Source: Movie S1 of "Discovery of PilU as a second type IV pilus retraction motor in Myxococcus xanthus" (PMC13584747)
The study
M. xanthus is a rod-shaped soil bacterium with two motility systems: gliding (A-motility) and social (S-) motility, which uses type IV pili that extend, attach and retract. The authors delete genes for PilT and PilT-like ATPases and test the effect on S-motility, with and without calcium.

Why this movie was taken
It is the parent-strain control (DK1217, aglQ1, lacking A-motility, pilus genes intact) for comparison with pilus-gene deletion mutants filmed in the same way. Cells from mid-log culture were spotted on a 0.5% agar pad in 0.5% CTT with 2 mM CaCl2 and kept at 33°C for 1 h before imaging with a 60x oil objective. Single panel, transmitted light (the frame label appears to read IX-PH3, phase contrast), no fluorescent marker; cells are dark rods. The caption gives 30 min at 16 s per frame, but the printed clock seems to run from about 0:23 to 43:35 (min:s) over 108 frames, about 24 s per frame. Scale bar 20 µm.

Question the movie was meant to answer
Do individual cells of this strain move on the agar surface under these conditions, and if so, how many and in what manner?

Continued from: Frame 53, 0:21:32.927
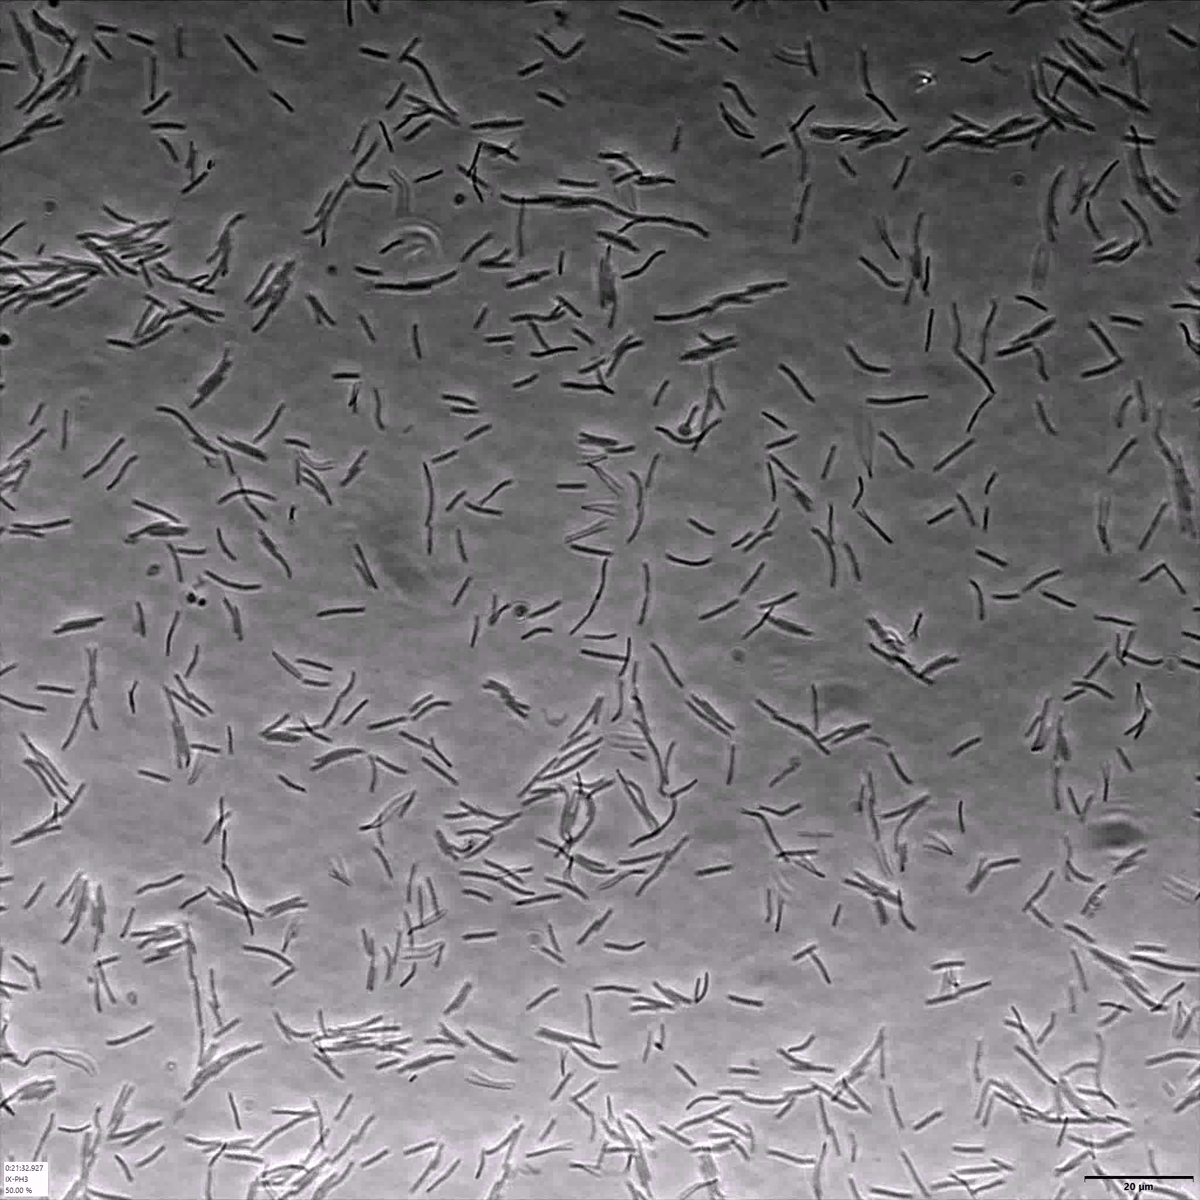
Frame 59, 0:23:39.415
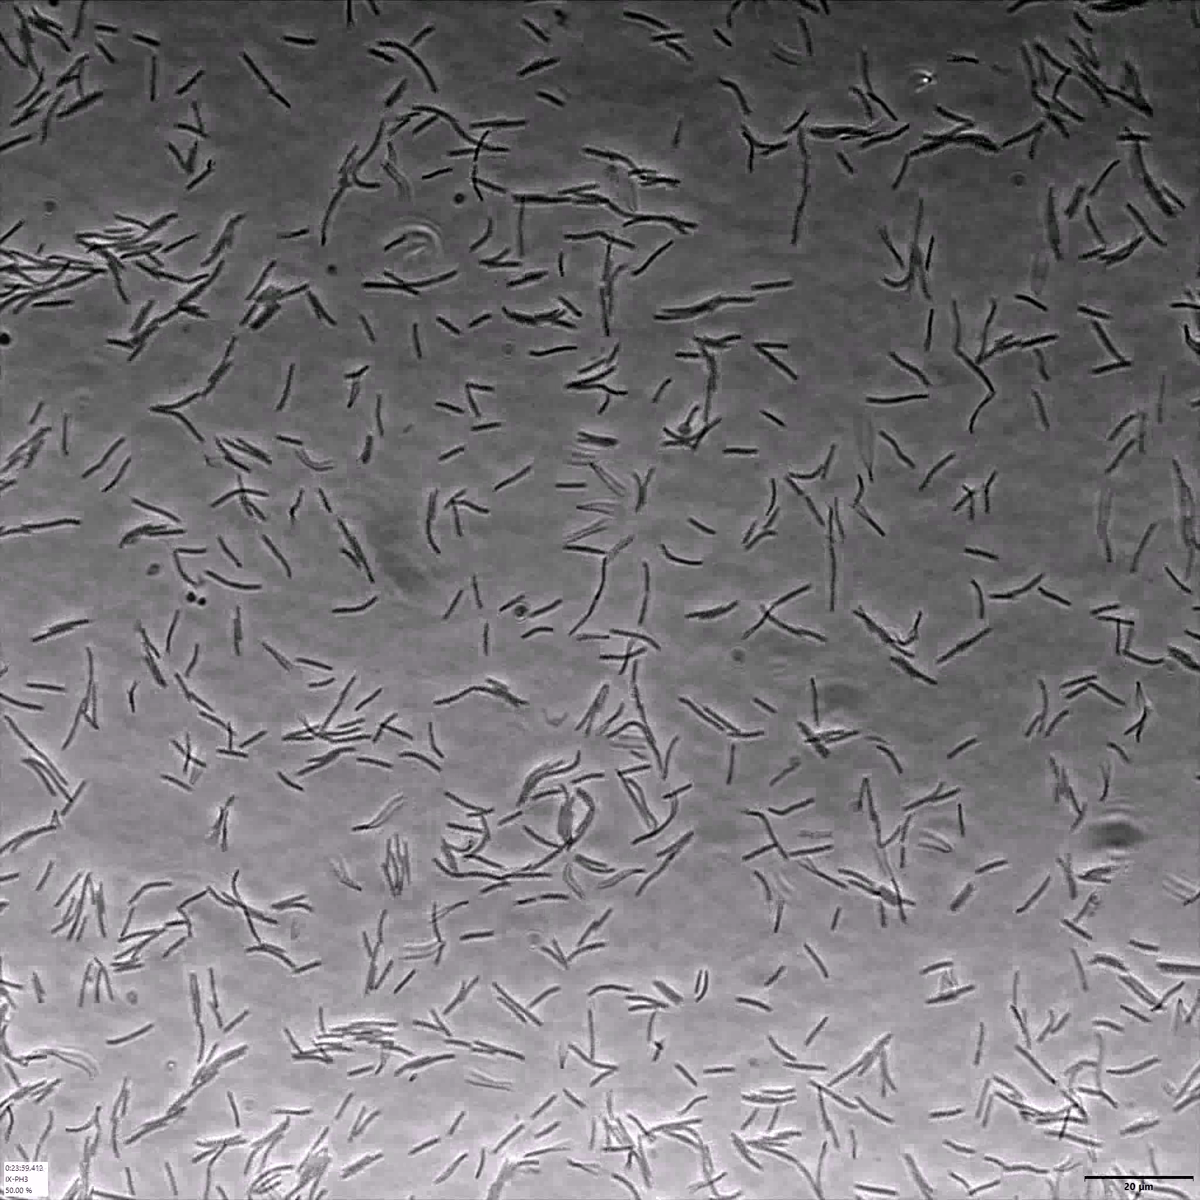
S-motility undoes several of the last links and makes new ones, so each contact still lasts only minutes. At the lower left, the horizontal group lets go of the vertical file in the second half of the interval and joins the crossed group beside it, while the diagonal stream below slides open again, regaining its lost lower half. Above, a rod bridging two groups slides up into the small crossed pair, leaving bare agar. Pili at its upper pole probably won over its other attachments.

Between there and the central ring, several upright rods leave a loose set, move about 10 µm over roughly a minute and gather into a compact parallel bundle. Pulling toward shared exopolysaccharide could explain this coordinated move, though each cell may be following its neighbour. The ring's diagonal chain breaks apart, while cells along its lower edge close into a curved file.

Compact sets elsewhere also slide into files, while several lone rods still barely move.

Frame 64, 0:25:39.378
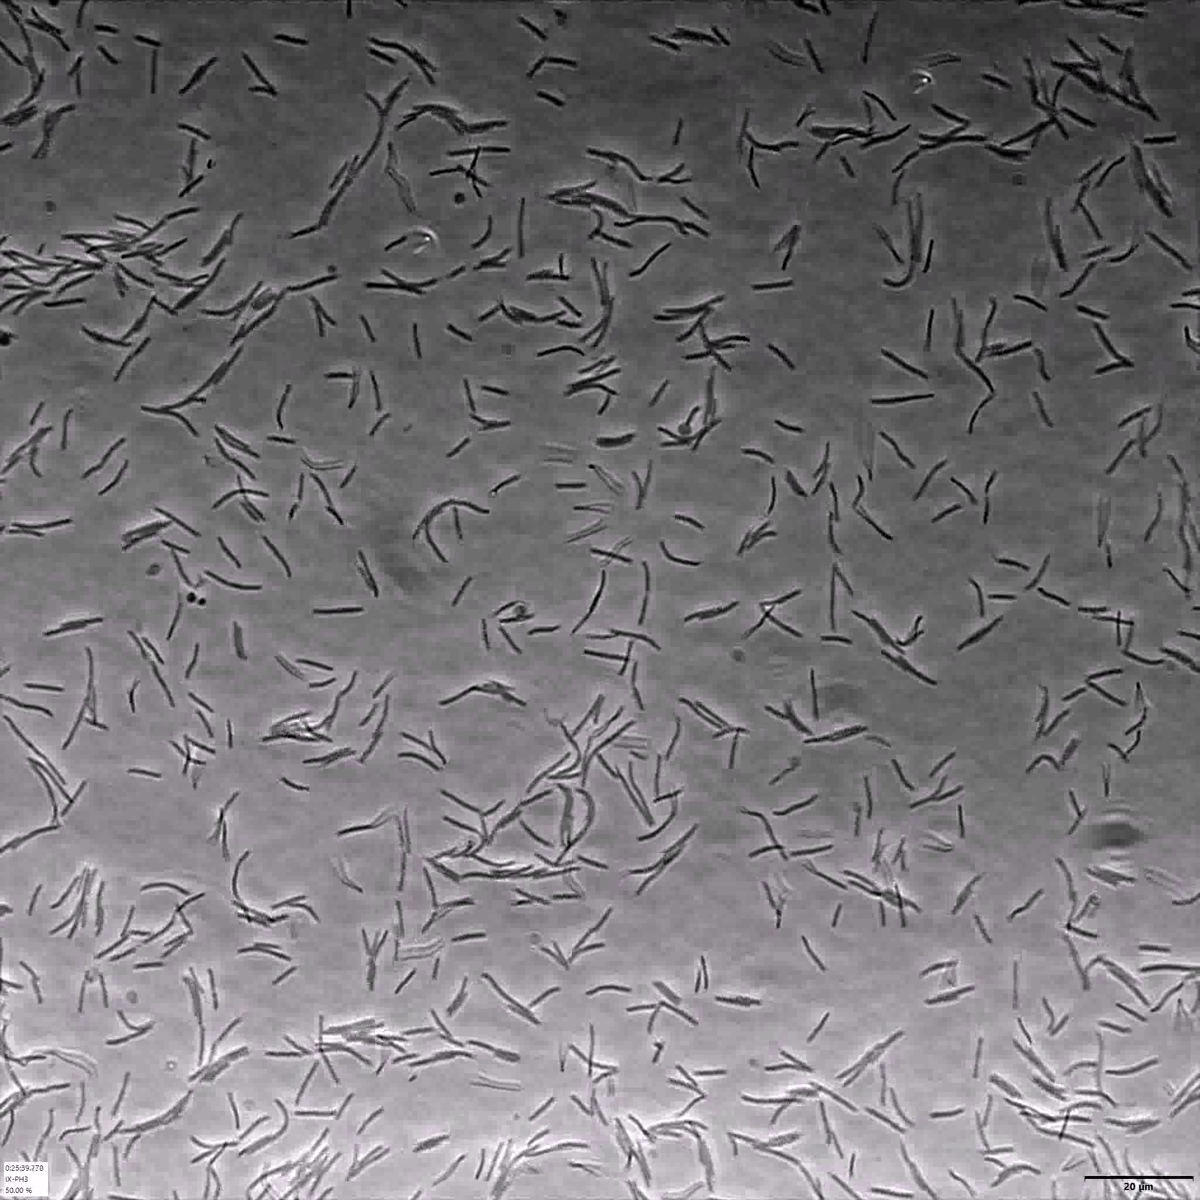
S-motility pulls apart the compact parallel bundle formed beside the central ring in the last interval. It splits lengthwise within about 25 s: one pair moves upward, the other rods move down, and by the end they form only a loose vertical file. If the cells had shared an anchor, it did not hold them, so the bundle was probably a brief crossing of independently pulling cells rather than a coordinated unit.

Elsewhere, rods align into longer streams. The ring's upper-left cells slide into a diagonal line about 35 µm long, reaching the cluster above it, and at the upper left a compact set opens to meet the file below in a stream about 40 µm long. Meanwhile, the long file hanging below the upper-right group lets go and shortens into a compact pair, leaving bare agar. Pilus retraction with low side-to-side friction would explain both lengthening and shortening. Several lone rods still barely move.

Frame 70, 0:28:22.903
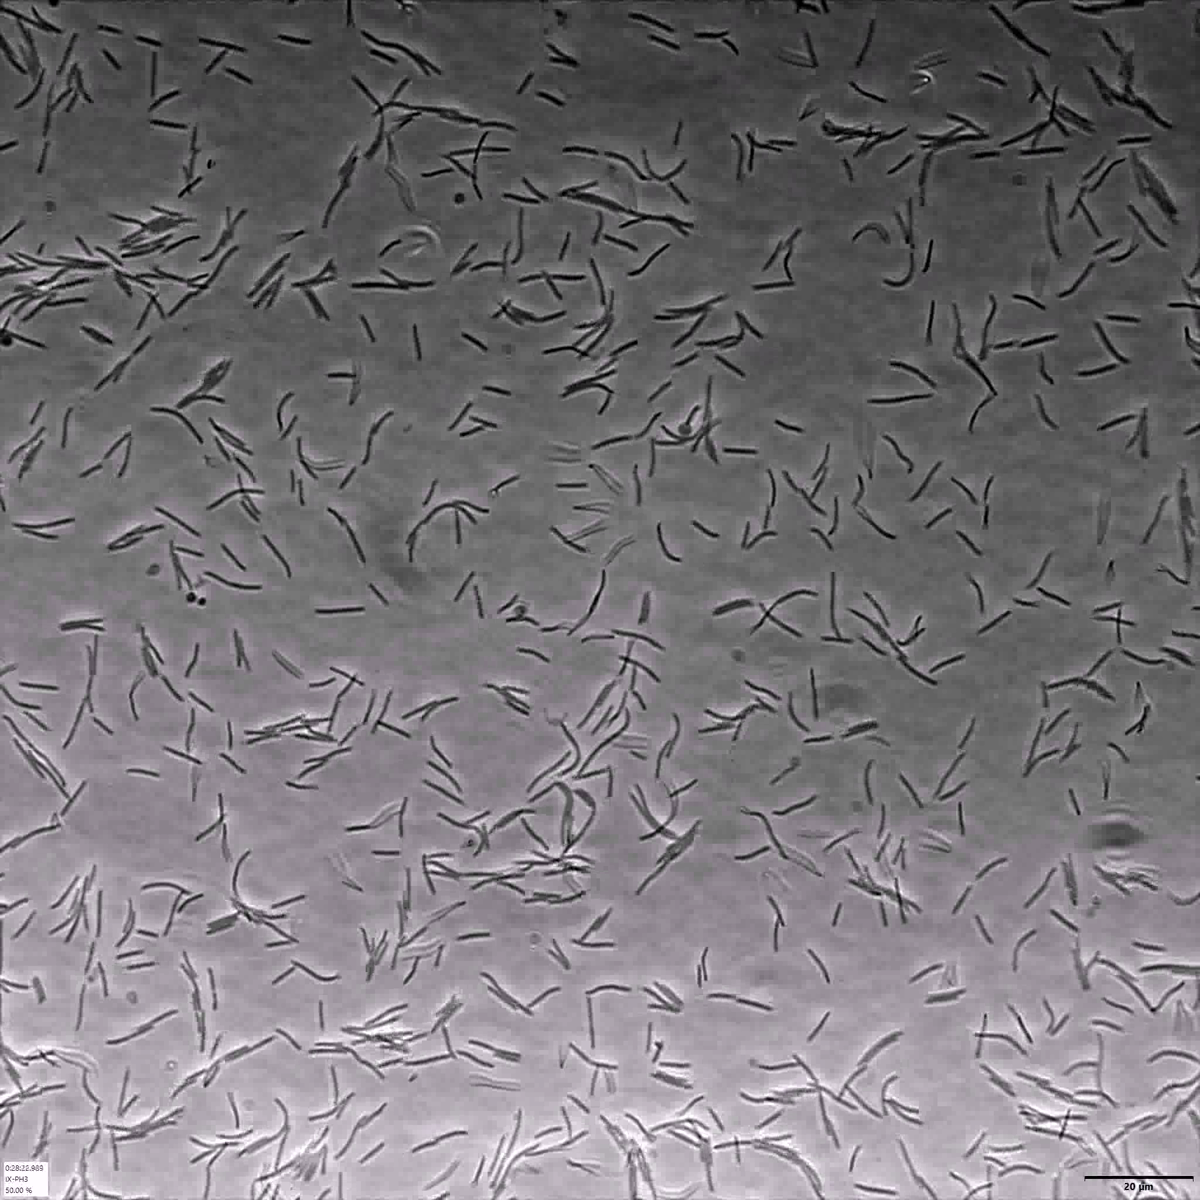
S-motility breaks up the streams formed in the last interval and sends cells in separate directions. At the upper left, the roughly 40 µm stream parts: its lower cells contract into a compact upright bundle, cells higher up form a loose fan, and bare agar opens between the sets. The line along the ring's upper-left side also breaks, while cells above the ring extend into a file reaching the crossed group overhead.

At the lower left, a few rods leave the lower end of a zigzag group, slide about 9 µm and dock as a compact set beside a branched group within roughly 80 s, then stay there while a curved cell in that group barely moves. Fast travel followed by a hold suggests pili pulled them to a local anchor, though pilus activity may simply have stopped. Nearby, a chain lengthens before dividing, its trailing cells joining one neighbour and the rest packing together, as opposed pulls could produce. Several lone rods still barely move.

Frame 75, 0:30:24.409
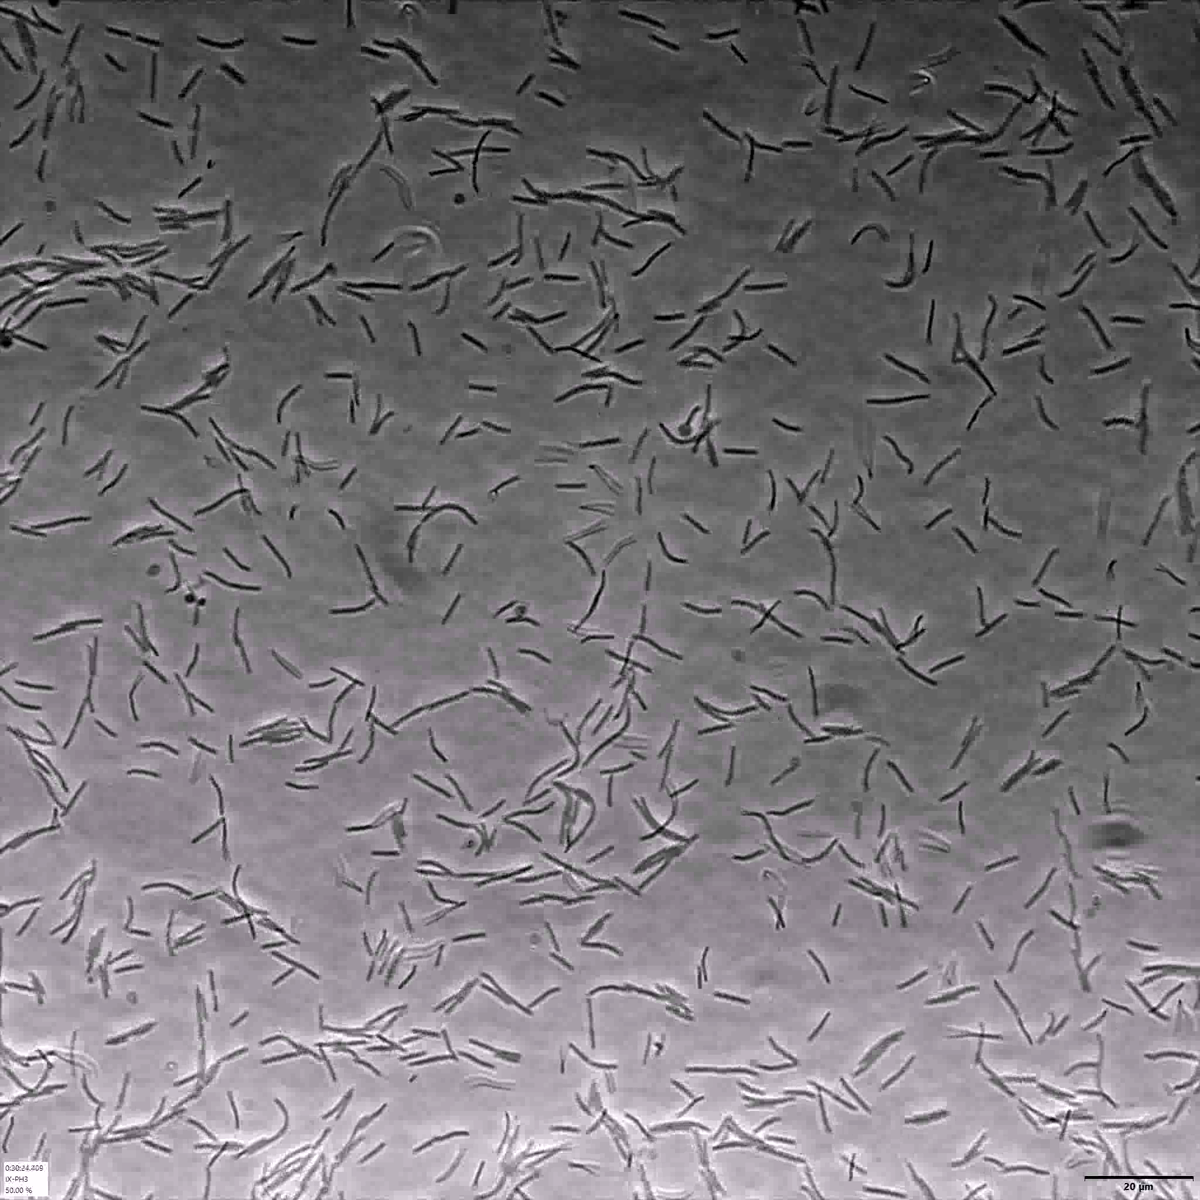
S-motility now links many neighbouring groups end to end, shifting away from the break-up of the last interval. Near the centre-right, a long upright rod, or two cells joined end to end, slides about 4 µm along its axis within about 50 s until its tip meets the V-shaped group above, and the resulting file, some 25 µm long, persists. A second vertical file of nearly 30 µm forms at the lower right and also holds. On the ring's lower edge, a horizontal file slides into the group beside it, making a curved stream nearly 50 µm long. Pili reaching a cell or exopolysaccharide ahead would probably favour such lines, which have so far proved short-lived.

The docked compact set at the lower left holds for less than a minute more, then comes apart. Some of its rods appear to slide into the branched group, where extra rods then emerge on the far side, while at least one lags behind on the near side, so the earlier hold was a pause rather than permanent anchoring. Just above the ring's upper-left side, a bridge to a compact set appears only in the last 25 s, another burst-like move. Several lone rods still barely move.

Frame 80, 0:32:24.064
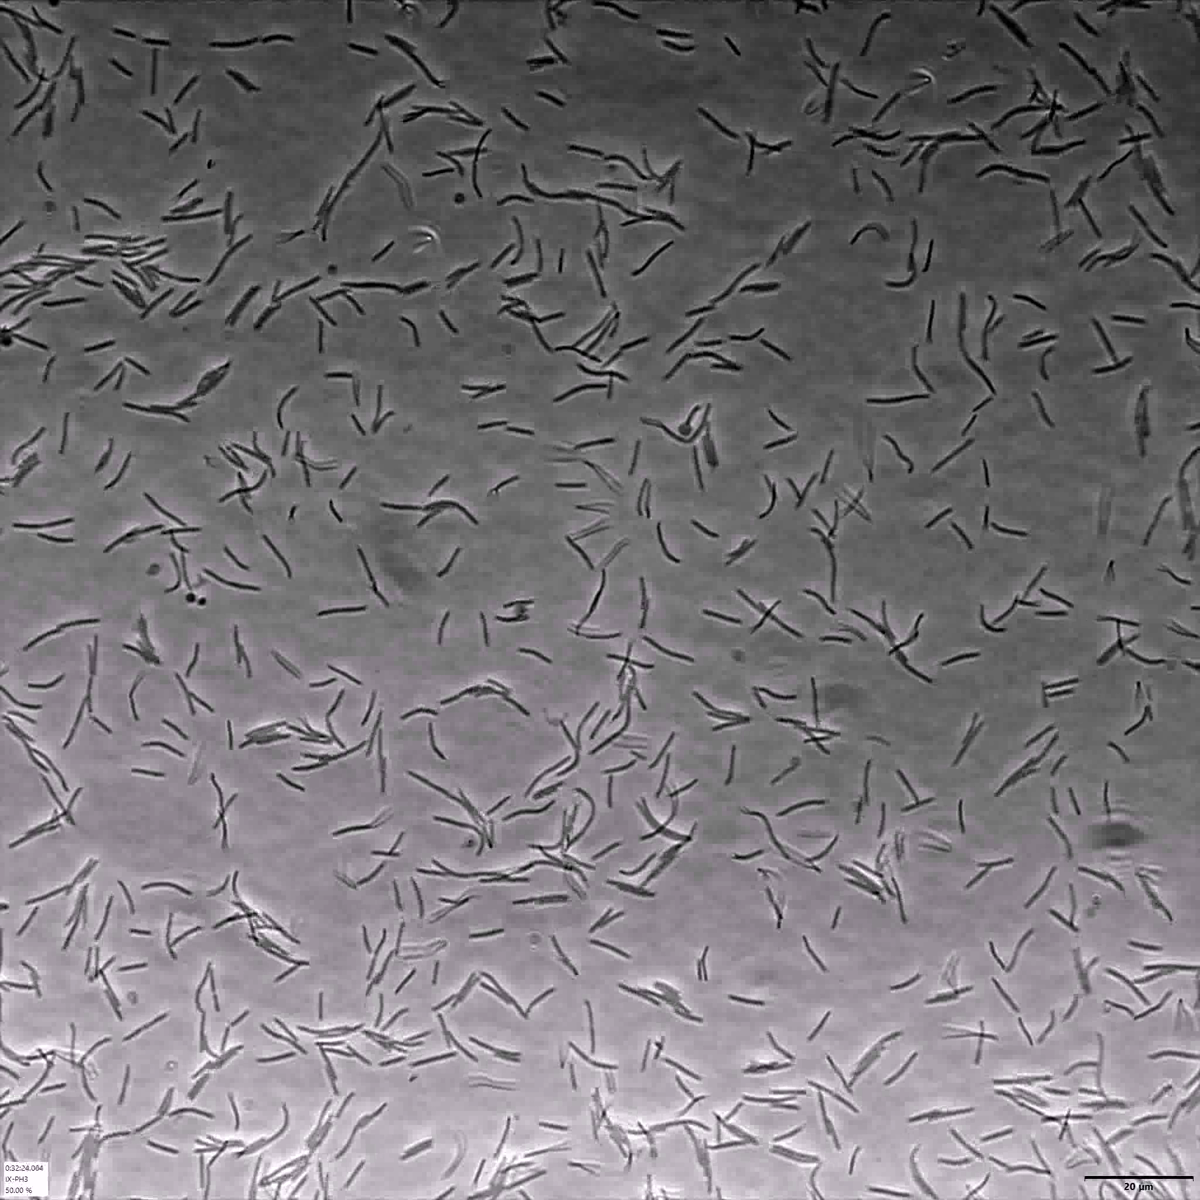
S-motility breaks several of the end-to-end links made in the last interval. The bridge along the ring's upper-left side parts within about 50 s, leaving one short rod in the gap, and the vertical file at the lower right breaks into short sets. The ring's lower stream also divides: its inner cells meet rods just above, while others remain as separate sets below. Pulls toward competing anchors could cause this. The centre-right vertical file still holds, so some links outlast others.

At the lower left, a straight upright file opens lengthwise into an inverted V by mid-interval and keeps roughly that shape. Low flank adhesion would let different poles pull its rods apart, though passive pivoting is possible. Below the ring, an arched chain draws off an upright rod and packs into a compact set, while that rod stays put. Joining continues too: in the upper centre, a compact pair slides open to extend a diagonal file to about 35 µm. Several lone rods still barely move.

